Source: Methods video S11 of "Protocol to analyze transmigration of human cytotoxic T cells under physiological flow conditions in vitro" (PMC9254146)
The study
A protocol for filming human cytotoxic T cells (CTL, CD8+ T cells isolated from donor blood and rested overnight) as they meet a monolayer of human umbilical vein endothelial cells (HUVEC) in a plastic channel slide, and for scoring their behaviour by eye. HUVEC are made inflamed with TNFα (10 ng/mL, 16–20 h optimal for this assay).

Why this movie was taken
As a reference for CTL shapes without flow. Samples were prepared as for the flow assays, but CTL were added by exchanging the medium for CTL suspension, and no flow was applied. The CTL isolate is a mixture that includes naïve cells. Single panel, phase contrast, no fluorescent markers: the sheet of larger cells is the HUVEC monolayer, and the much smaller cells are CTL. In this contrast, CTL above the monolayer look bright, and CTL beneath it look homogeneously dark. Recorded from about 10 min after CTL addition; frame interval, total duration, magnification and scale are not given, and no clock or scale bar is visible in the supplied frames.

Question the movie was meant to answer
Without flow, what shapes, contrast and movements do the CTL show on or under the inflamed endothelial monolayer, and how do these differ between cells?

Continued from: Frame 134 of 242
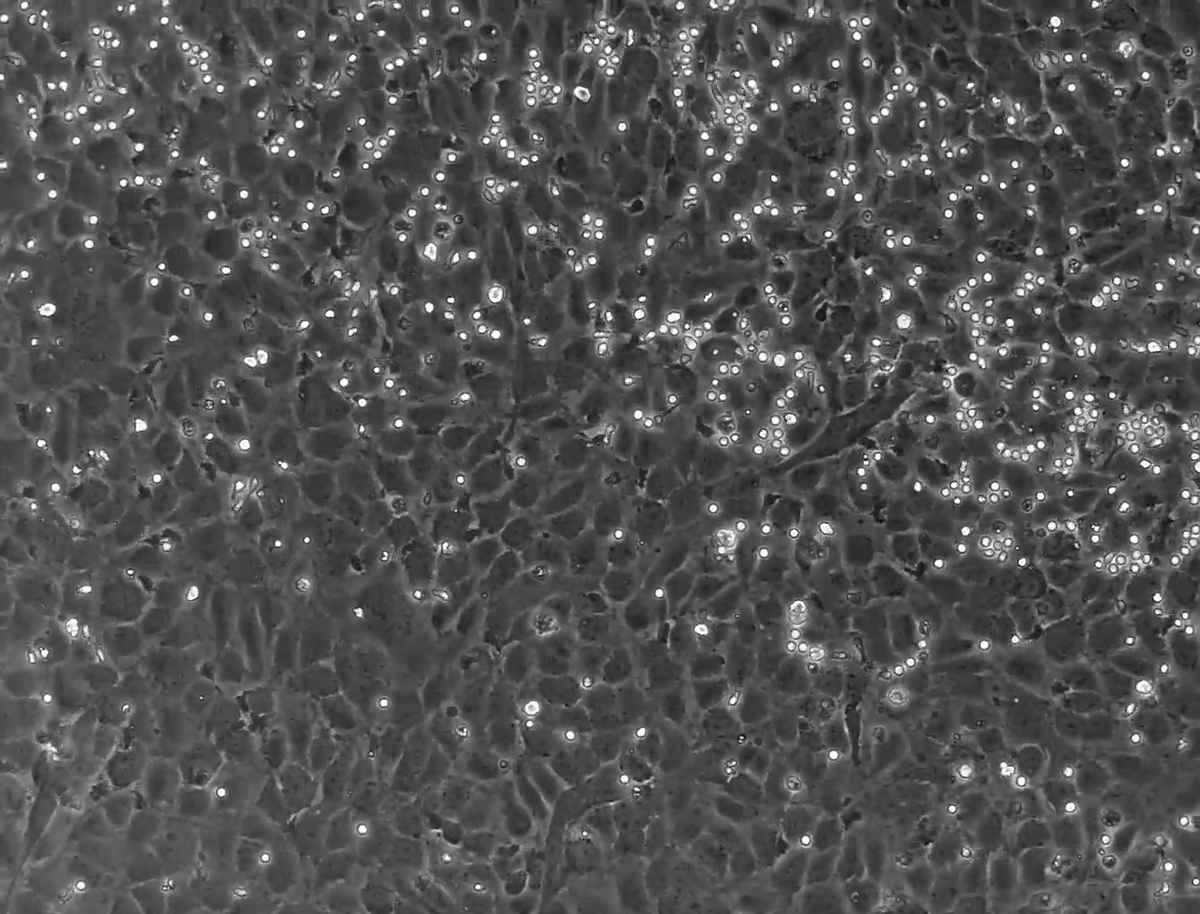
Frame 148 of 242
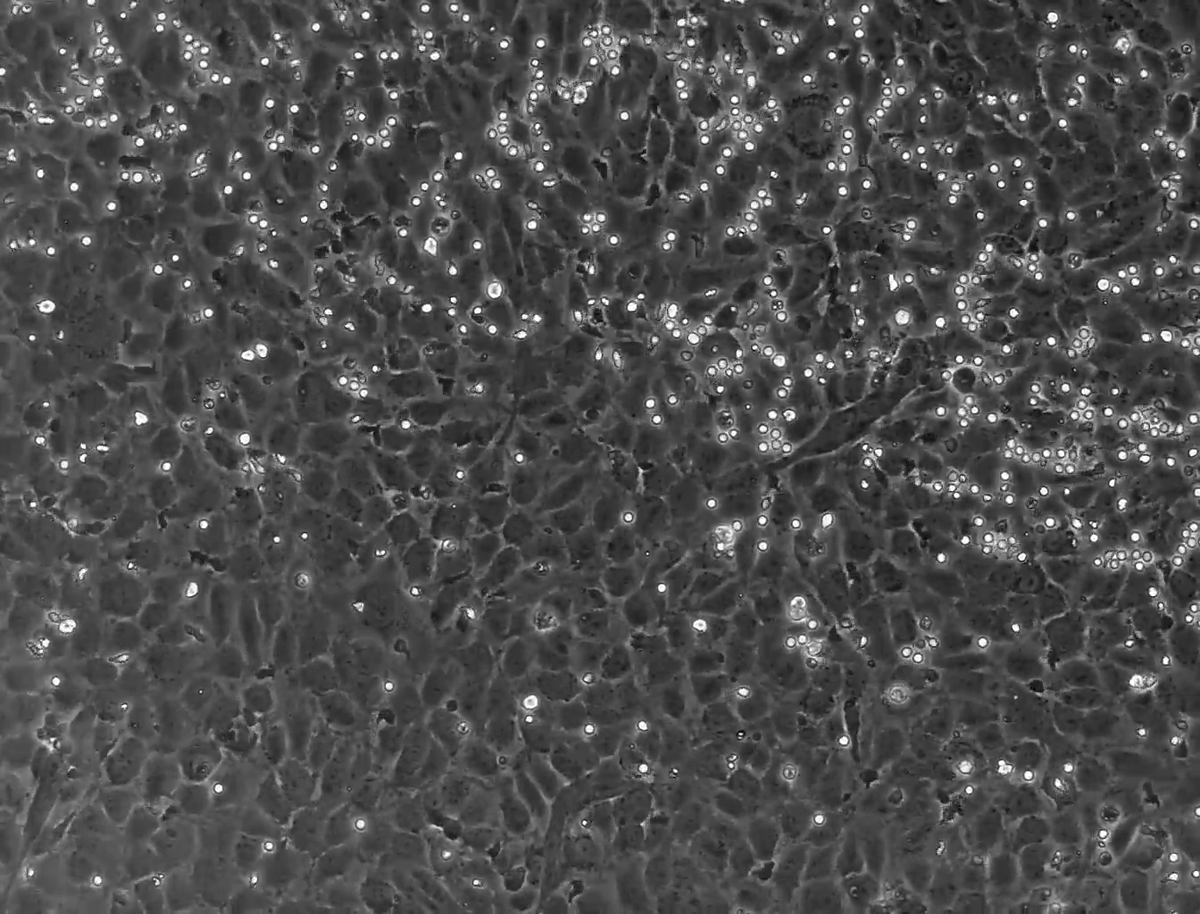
Another CTL goes from bright to dark in the sparse region below the large spindle cell. A textured, angular cell draws into a compact bright body at frames 136 to 137, is nearly gone at frame 138, and from frame 139 a dark body lies beside the place and extends away. This fits crossing, so at least some dark bodies appearing here have arrived through the sheet rather than only by crawling in below it. A bright speck near its end at frame 146 could be another cell or part of it still above the sheet.

Elsewhere, dark CTL, probably beneath the HUVEC, stretch along borders. Above the large spindle cell, a compact dark body and its neighbours shift and draw out over the first half of the interval into a narrow, irregular column, which persists while its outline keeps changing. Actin-driven fronts advancing through a tight space would produce this, although several cells lining up would look the same.

Round CTL above the endothelium keep trading partners. The tight rosette in the dense patch opens early into a broad horizontal band, while part of a nearby row gathers into a new small clump. The arc along one HUVEC's edge also breaks up into a compact group, so its hold was temporary. The monolayer shows no broad opening.

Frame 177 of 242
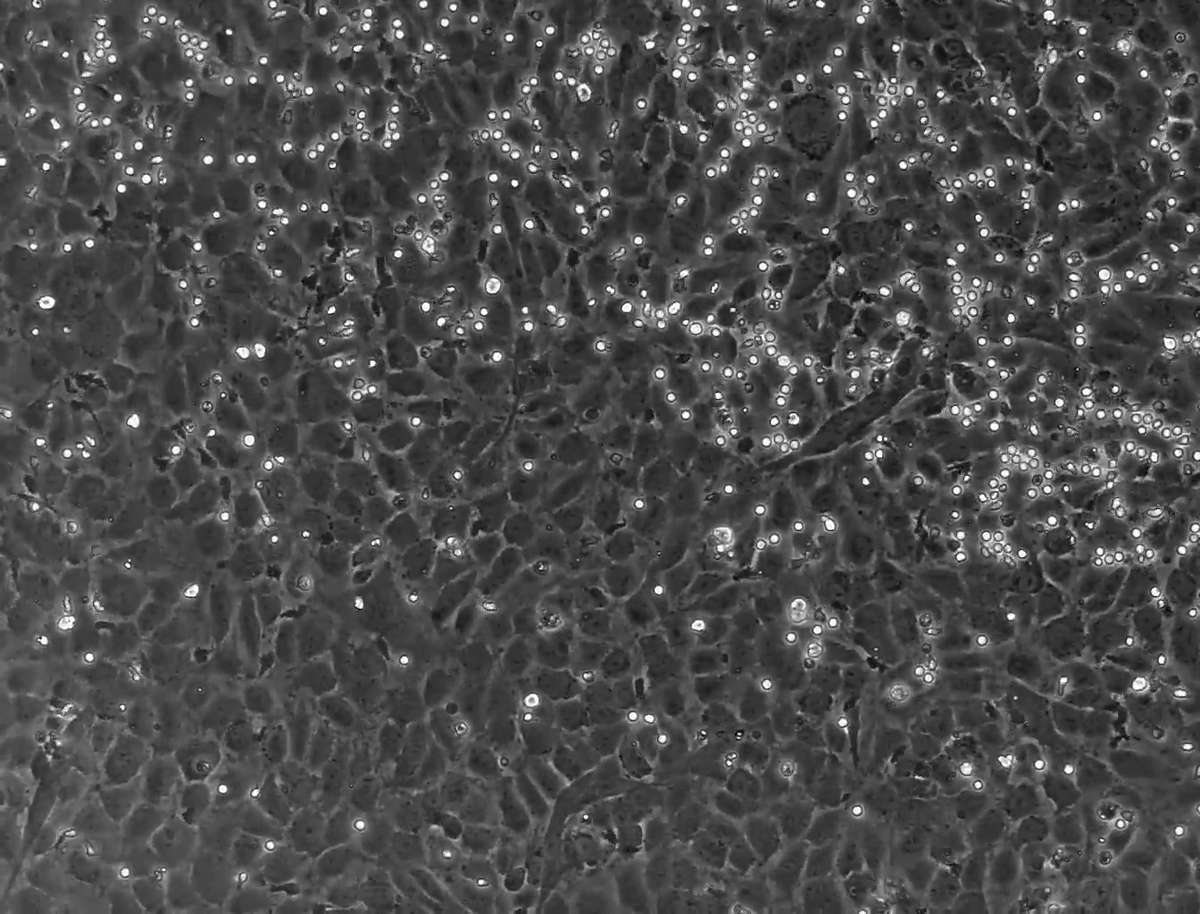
Several CTL cross, or appear to, in this interval. The fullest sequence is in the sparse region below the spindle cells: a polarized CTL trailing a tail crawls to a HUVEC border, pauses there with a shrinking bright core at frames 163 to 166, is dark at frame 167, and then stretches into a streak that leaves along the border. Below the large spindle cell, a CTL passes from an angular outline to a bright bead and then a dark body between frames 165 and 173. Far above, a third rounds up brightly at a border and becomes a dark wedge at frame 159. Each change takes one to three frames. A neighbour of the second cell dims to uniform grey and regains its outline without evident crossing, so brief darkening is not enough.

Above the large spindle cell, the dark column shortens, then lobed pieces surround one endothelial cell and form a branched, scattered group, as expected of myosin-driven gathering and actin-driven probing. Newly crossed cells could add to such groups.

In the dense patch, a straight band of round CTL bends and packs into a rosette while a small clump disperses. Their shared drift is fading. At the large spindle cell's upper end, a rounded profile brightens along its rim, then dims as dark bodies become clearer beside it; no broad opening appears.

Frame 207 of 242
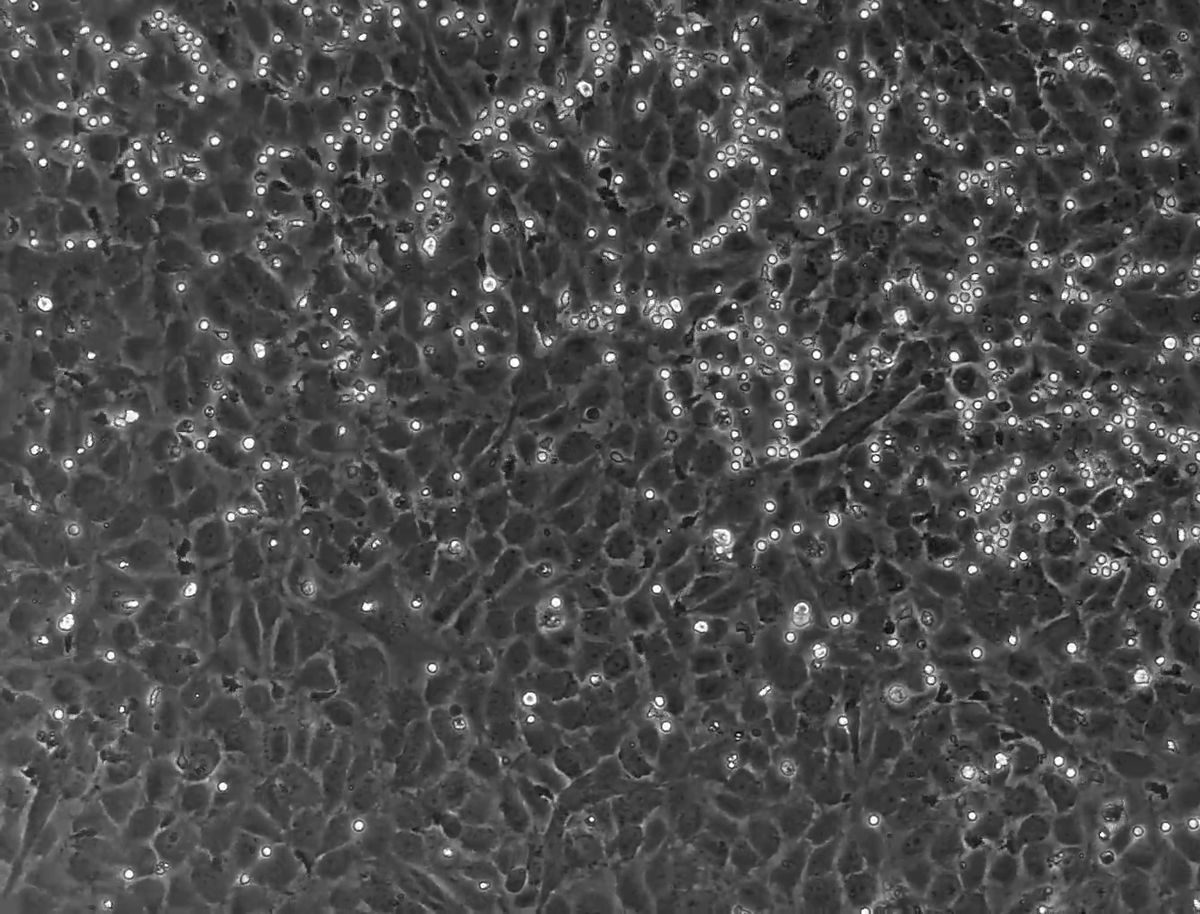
CTL continue to turn dark at endothelial borders. Beside a large, textured bright cell, a small CTL with a bright core darkens at frames 177 to 178, then branches and moves along a border. Between the two spindle cells, another shrinks from a bright body to a speck at frame 184 and is a spread dark body at frame 185; it later narrows past a round bright CTL and emerges on its far side, which suggests it lies beneath. The same cell was dark at the start, before its bright phase, so dark contrast can come and go around a crossing, or in a cell flattened above the sheet.

Above the large spindle cell, the branched dark group breaks into smaller bodies and becomes less distinct, perhaps by crawling away or flattening. The dark group beyond the thin spindle cell is also less conspicuous, so a growing dark fraction is not established.

Round CTL now show little shared drift, yet in the dense patch a row still packs into a rosette without elongating. Bright CTL beside a large bright cell stretch and bend while staying there, as expected of polarized cells probing above the sheet. At the large spindle cell's upper end, the HUVEC-sized profile regains its bright rim and keeps it, suiting a raised or contracted margin; no broad opening appears.

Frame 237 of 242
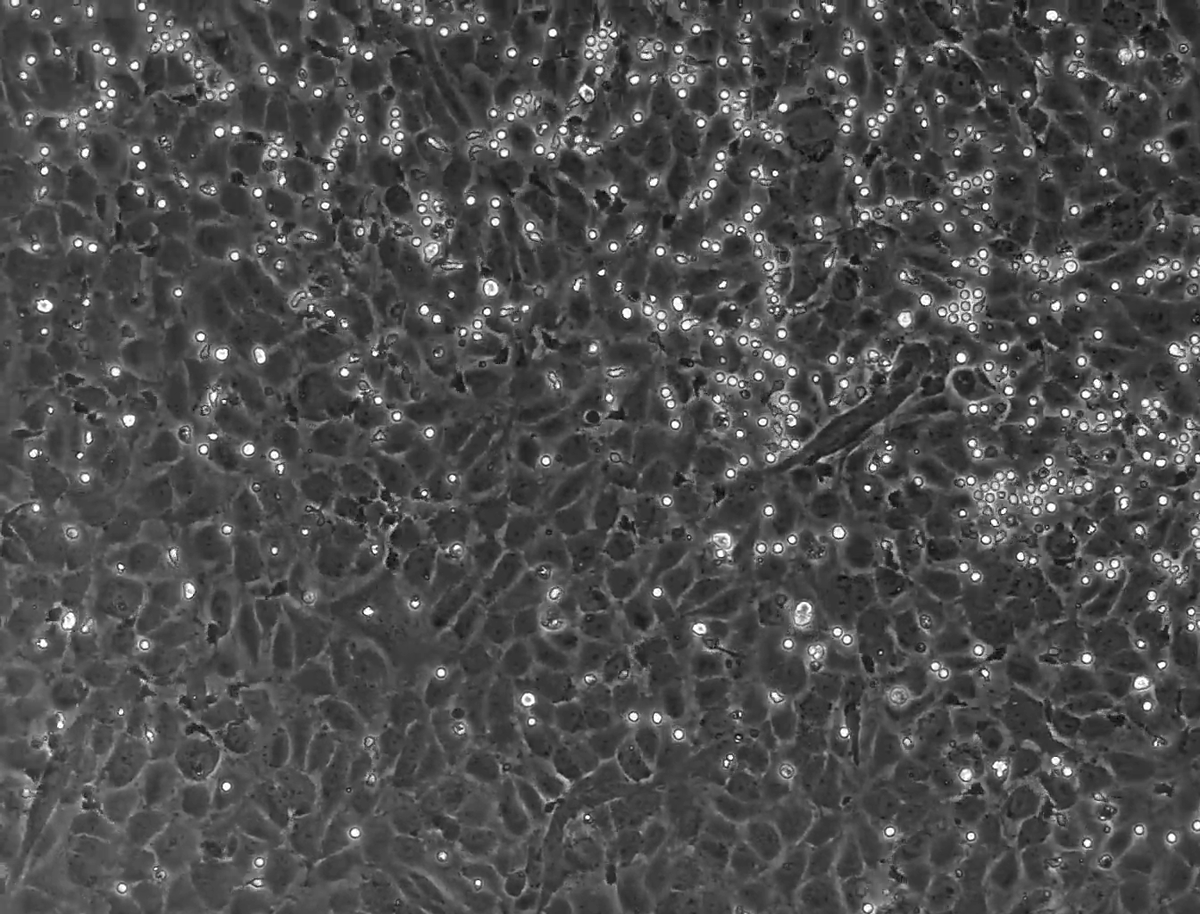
Dark CTL, probably beneath the HUVEC, are again active far from the dense patch. In the sparser monolayer on the other side of the thin spindle cell, irregular dark bodies become clear at endothelial borders during the interval, and a branched group lies there by the end, where small bright, angular cells were before. Probing CTL arriving along borders would explain this, as would local crossing, but no individual can be followed from bright to dark. With the earlier losses above the large spindle cell, this points to redistribution more than steady growth of the dark fraction.

Above the sheet, the central row of bright CTL thins early. Beside the large bright cell, round CTL pass through a bent row before packing into a rosette, and the dense patch widens into a compact band. The cells stay round, so drift and reversible contact still suffice.

The large spindle cell and the rimmed profile at its end persist. No broad opening appears, so the dark CTL evidently move without disrupting the monolayer on a large scale.

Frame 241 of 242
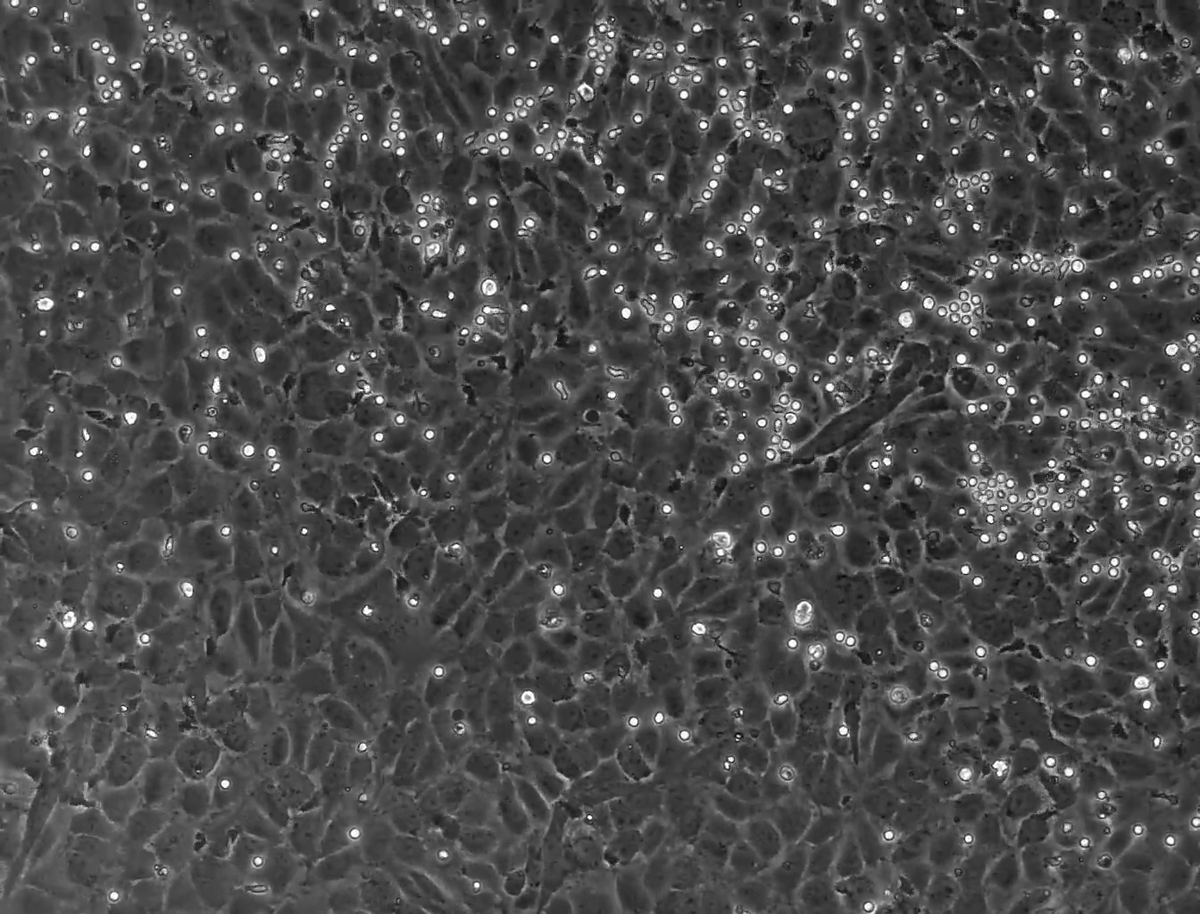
A CTL turns dark in the last frames. Beside the thin spindle cell, a faint, textured CTL rounds up with a bright core at frames 238 to 239, breaks into dark pieces at frame 240, and is a dark, pointed body at frame 241. This repeats the crossing-like sequence seen earlier, but the movie ends before its fate is clear.

Other dark CTL, probably beneath the HUVEC, keep alternating between extending and gathering. Above the rimmed profile at the large spindle cell's end, a dark body with thin arms pulls into a compact, lobed one within about two frames. Among the bright CTL further above the spindle cell, another gathers into a broader, ragged shape. Both remain near the same borders, as expected of actin-driven probing followed by myosin contraction.

Above the sheet, the rosette persists while the nearby band of CTL draws out into a longer row, mostly of round cells, which suits settling along low ground. A few bright CTL remain elongated, so polarized cells coexist with round ones. The HUVEC show no broad opening. Without flow, then, round CTL mostly rest or are carried, polarized ones crawl, and some can be followed as they turn dark at endothelial borders; roundness alone cannot identify naïve cells.

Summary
TNFα-inflamed HUVEC are known from other work to present adhesion molecules and chemokines that let T cells stop, polarize, crawl and cross. Without flow, CTL reach them by settling, and no shear removes unresponsive cells. In frame 1, about 10 min after addition, three states already coexist: round bright CTL and elongated or angular bright CTL above the sheet, and irregular dark CTL, probably beneath it. Decoding faults make frames 14–32 largely unreadable for single cells.

More than ten CTL can be followed from bright to dark, for example at frames 3–5, 64–67, 88–90, 124–127, 163–167 and 183–185. In the fullest sequences (124–127, 163–167) a polarized CTL crawls to an endothelial border, its bright part shrinks, a dark body replaces it within one to three frames, and this moves off along the border. Dark CTL extend, gather and crawl; one covers three to four CTL diameters and passes a stationary round bright CTL (48–55). Round CTL drift together early on, a shared movement that fades by about frame 177, and form reversible chains and rosettes. The HUVEC sheet shows no broad opening, though CTL-sized gaps could be missed.

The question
The movie answers much of this. Shapes are round bright, elongated or angular bright, and lobed, branched or streak-like dark. Round CTL mostly rest or are carried; polarized CTL crawl and change outline; dark CTL probe, stretch and crawl along borders. Some polarized or compact bright CTL turn dark, as expected of crossing. Dark contrast is not proof: some cells darken and brighten again (82–87, 176–185), and companion movies of this protocol show dark CTL that become bright again, including one labelled as not having crossed. The movie cannot show whether cells pass between or through HUVEC, how firmly they adhere, or which are naïve. Without a frame interval or scale, speeds cannot be given.

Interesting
1. The bright part of a CTL shrinks to a bead while a dark body spreads beside it (126, 166, 172, 184). This looks like the cell body passing through a narrow opening. I am fairly confident of the sequence, less of the route. Confocal stacks with labelled CTL and VE-cadherin would show depth and path; ROCK or Arp2/3 inhibition would test the mechanics.

2. Some CTL go dark, bright and dark again (82–87, 176–185). They may start to cross and return, or flatten above the sheet first. This is a guess; a side view or interference reflection imaging would separate the two.

3. Round CTL share a drift that dies away, yet rosettes keep forming (78, 134, 177, 237). Residual medium movement may carry weakly held cells, and low ground or brief contacts may collect them. I am fairly confident of the drift, less of the cause of clustering. CTL-sized beads, LFA-1 blockade and mapping of HUVEC height would tell.

